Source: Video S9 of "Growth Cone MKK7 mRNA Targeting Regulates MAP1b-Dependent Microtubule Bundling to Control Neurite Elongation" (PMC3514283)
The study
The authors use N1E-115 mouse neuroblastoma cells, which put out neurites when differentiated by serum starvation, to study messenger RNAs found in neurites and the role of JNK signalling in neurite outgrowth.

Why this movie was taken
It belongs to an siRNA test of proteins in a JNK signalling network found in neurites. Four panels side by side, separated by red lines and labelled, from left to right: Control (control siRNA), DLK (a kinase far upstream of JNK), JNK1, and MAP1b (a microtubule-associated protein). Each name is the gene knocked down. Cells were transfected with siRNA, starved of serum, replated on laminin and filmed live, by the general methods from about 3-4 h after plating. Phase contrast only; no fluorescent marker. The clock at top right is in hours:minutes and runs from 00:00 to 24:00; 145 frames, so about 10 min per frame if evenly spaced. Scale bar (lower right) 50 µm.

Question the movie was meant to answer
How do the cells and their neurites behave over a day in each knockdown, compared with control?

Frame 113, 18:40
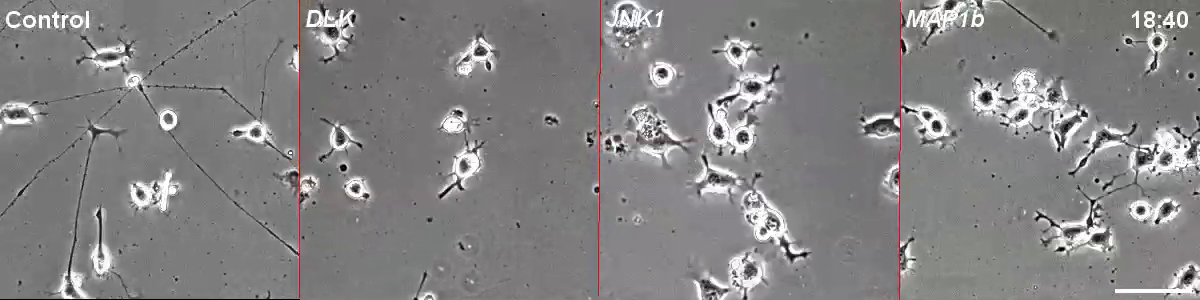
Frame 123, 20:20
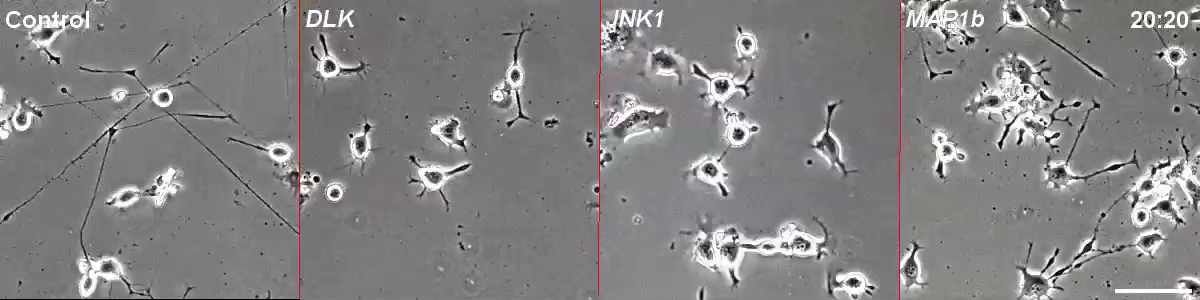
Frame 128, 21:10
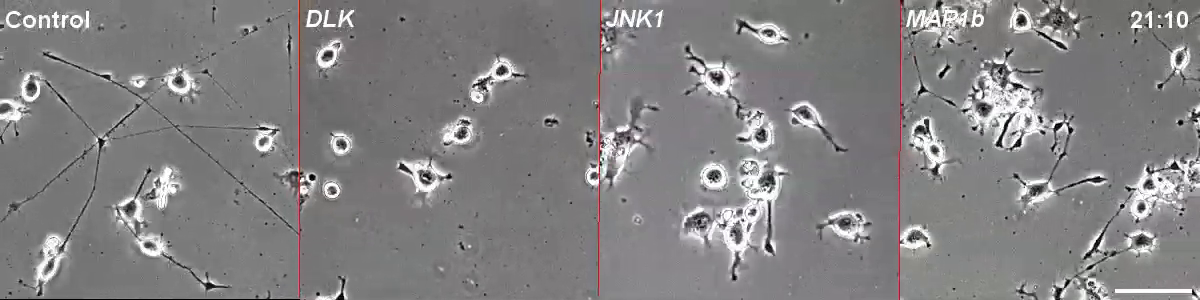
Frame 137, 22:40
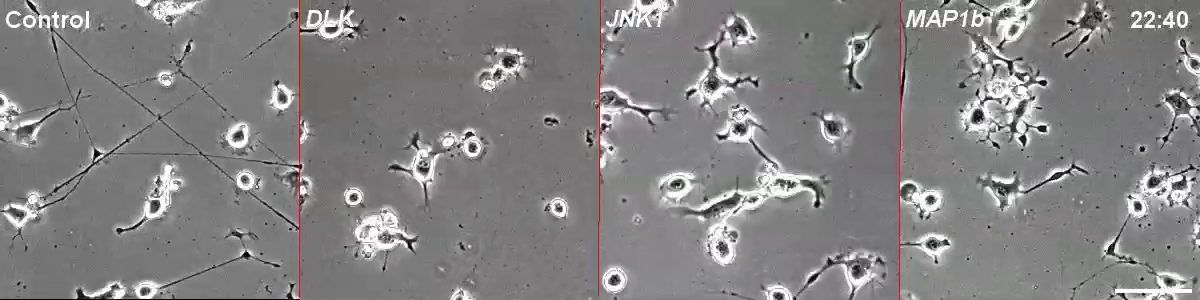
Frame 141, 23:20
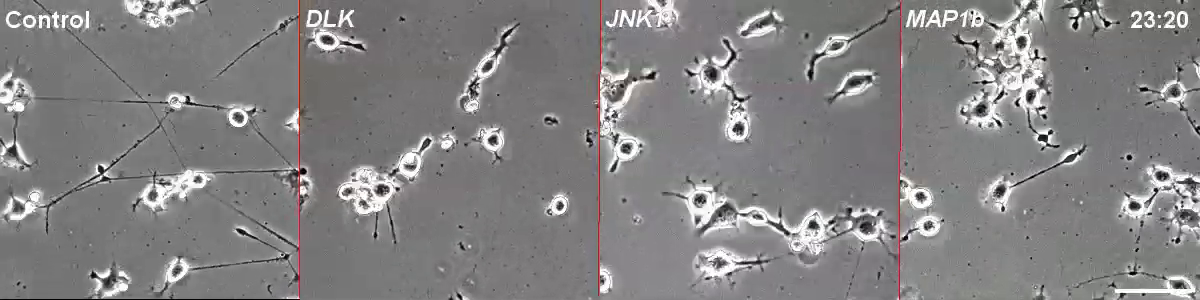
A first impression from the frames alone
A growth cone appears to become a lasting triangular node in a tensioned neurite network. Seen: the end of the control shaft fans out, forks, and then stays for about 4.5 h as a dark triangular thickening where several straight shafts meet. It drifts only slowly, while one daughter arm extends past it and another shaft lets go after 23:00. Established: neurites can adhere, zipper and carry tension, and a free junction should settle where its tensions balance. Inference: the growth cone has changed from an exploring tip into a mechanical junction whose position is set by the pull of several cells. The notes treat it as a landmark and do not explain its persistence or triangular shape.

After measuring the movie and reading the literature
A forked neurite's branch point under tension
The lasting dark triangle is a fork left where a growth cone split in two, and in the one detachment seen there, as in one similar event in another movie, the fork shifted away from the arm that let go, as expected if its arms pull on it.

Tension was not measured and no arm was cut, so the cause given here is inferred from shape and movement in one tracked node, with one comparison event in Video S2.

The dark triangle in the Control panel is real. A growth cone at the end of a long straight shaft fans sideways at frames 111-116 and sends out two daughter arms; a compact triangle stays between them and the parent shaft. It lasts to about frame 140, roughly 4.5 hours. Stage drift is nil.

The reader's picture needs narrowing. The triangle is most simply the fork of one neurite, not a knot of several cells. It exists before touching the long crossing neurite, later parts from it, and ends on its other side. This rests on continuity, since no cell is labelled.

The mechanical half is supported but modestly. The node wanders over 16 x 26 µm, so it is not pinned. After the upper-left arm lets go at frame 140, the node ends 11-13 µm away, opposite to the lost arm (cosine 0.95-1.00 at frames 141-144), and its distance from the line joining the two remaining arms falls from 16-19 to 7-9 µm. The triangle is gone within two or three frames. Against this, at frame 140 the move is only 5.9 µm and off-axis (cosine 0.43), the two-frame shift (11.2 µm) barely exceeds earlier wandering (10.7 µm), and the positions are hand-read; the tracker's frame-141 position gives a smaller shift.

In S2 at frames 92-93 a branch arm releases and the fork moves opposite to it. By hand it also flattens (13.7 to 5.1 px from the chord); the automatic point, near the retraction bulb, does not show that, and the soma moved too. So 2 of 2 scored releases agree in direction, but both were picked by eye. Persistent forks also occur in S2, and a similar node in this movie's MAP1b panel.

The shaft is bent before release and the fork stops short of the straight line, so adhesion or zippering probably takes some load. The dark body may be the growth-cone remnant, judging by a similar tubulin-filled swelling in another cell in S3.

The source paper passages and Figures 1, 4, 7 and S13 do not treat branch points. The physics is known: PMC5478281 states that tensions at a three-way axon junction must balance and that breaking the balance quickly shifts it. PMC8714070 reports early collapse of branches born by growth-cone splitting. What remains is another example of known behaviour.

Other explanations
1. Junction among several cells, set by their combined pull (reader's version): about 10%. The crossing neurite lies against the triangle from f119, but the node was triangular at f114-118 before contact, the two part at f133-134 and the node is on the other side by f137. Some shared load, including late zippering with the parent shaft, is not excluded.
2. Fixed adhesion to laminin alone: about 3%; the node wanders over 16 x 26 µm and shifts after release. Partial adhesion is likely.
3. Coincidental wandering or movement of the soma and right arm, rather than release of tension, as the cause of the final shift: about 10% for this event alone; the flattening and lasting fall in chord distance speak against it. This rival concerns the cause of the shift, not what the node is.
4. Small flattened soma, or overlap of uncoupled neurites: about 2% together.
5. Stage drift: excluded.

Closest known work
Nearest: PMC5478281 (opened; Smit et al. 2017). It says the force balance at a junction of three axon segments was considered by Bray 1979, Condron & Zinn 1997, Shefi 2004 and Anava 2009, that tensions at a static branch point sum to zero if it is not strongly attached, and that breaking the balance gives a fast shift of the point. Same: the behaviour seen here. Different: its own data are zippers of mouse olfactory axons; here a neuroblastoma fork loses an arm spontaneously. The four older papers were not opened.
PMC8714070 (opened): branches born by growth-cone splitting in hippocampal neurons are at high risk of collapse within hours. Same origin and fate; no mechanics.
PMC8807500 (opened): review; passages returned cover tension and towed growth, not this case.
Left as new: only another example, in another cell type.

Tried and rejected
Whole-panel phase correlation gave 5-7 px jumps, contradicted by specks and debris. Automatic arm angles after f119 are contaminated by the crossing neurite. Automatic node positions mis-locked at f116 and possibly at f141 and S2 f93; hand readings were used, which could favour the expected answer, so both are reported. No count of all releases or comparison across knockdowns. Seven literature searches found no direct N1E-115 or PC12 branch-point paper.

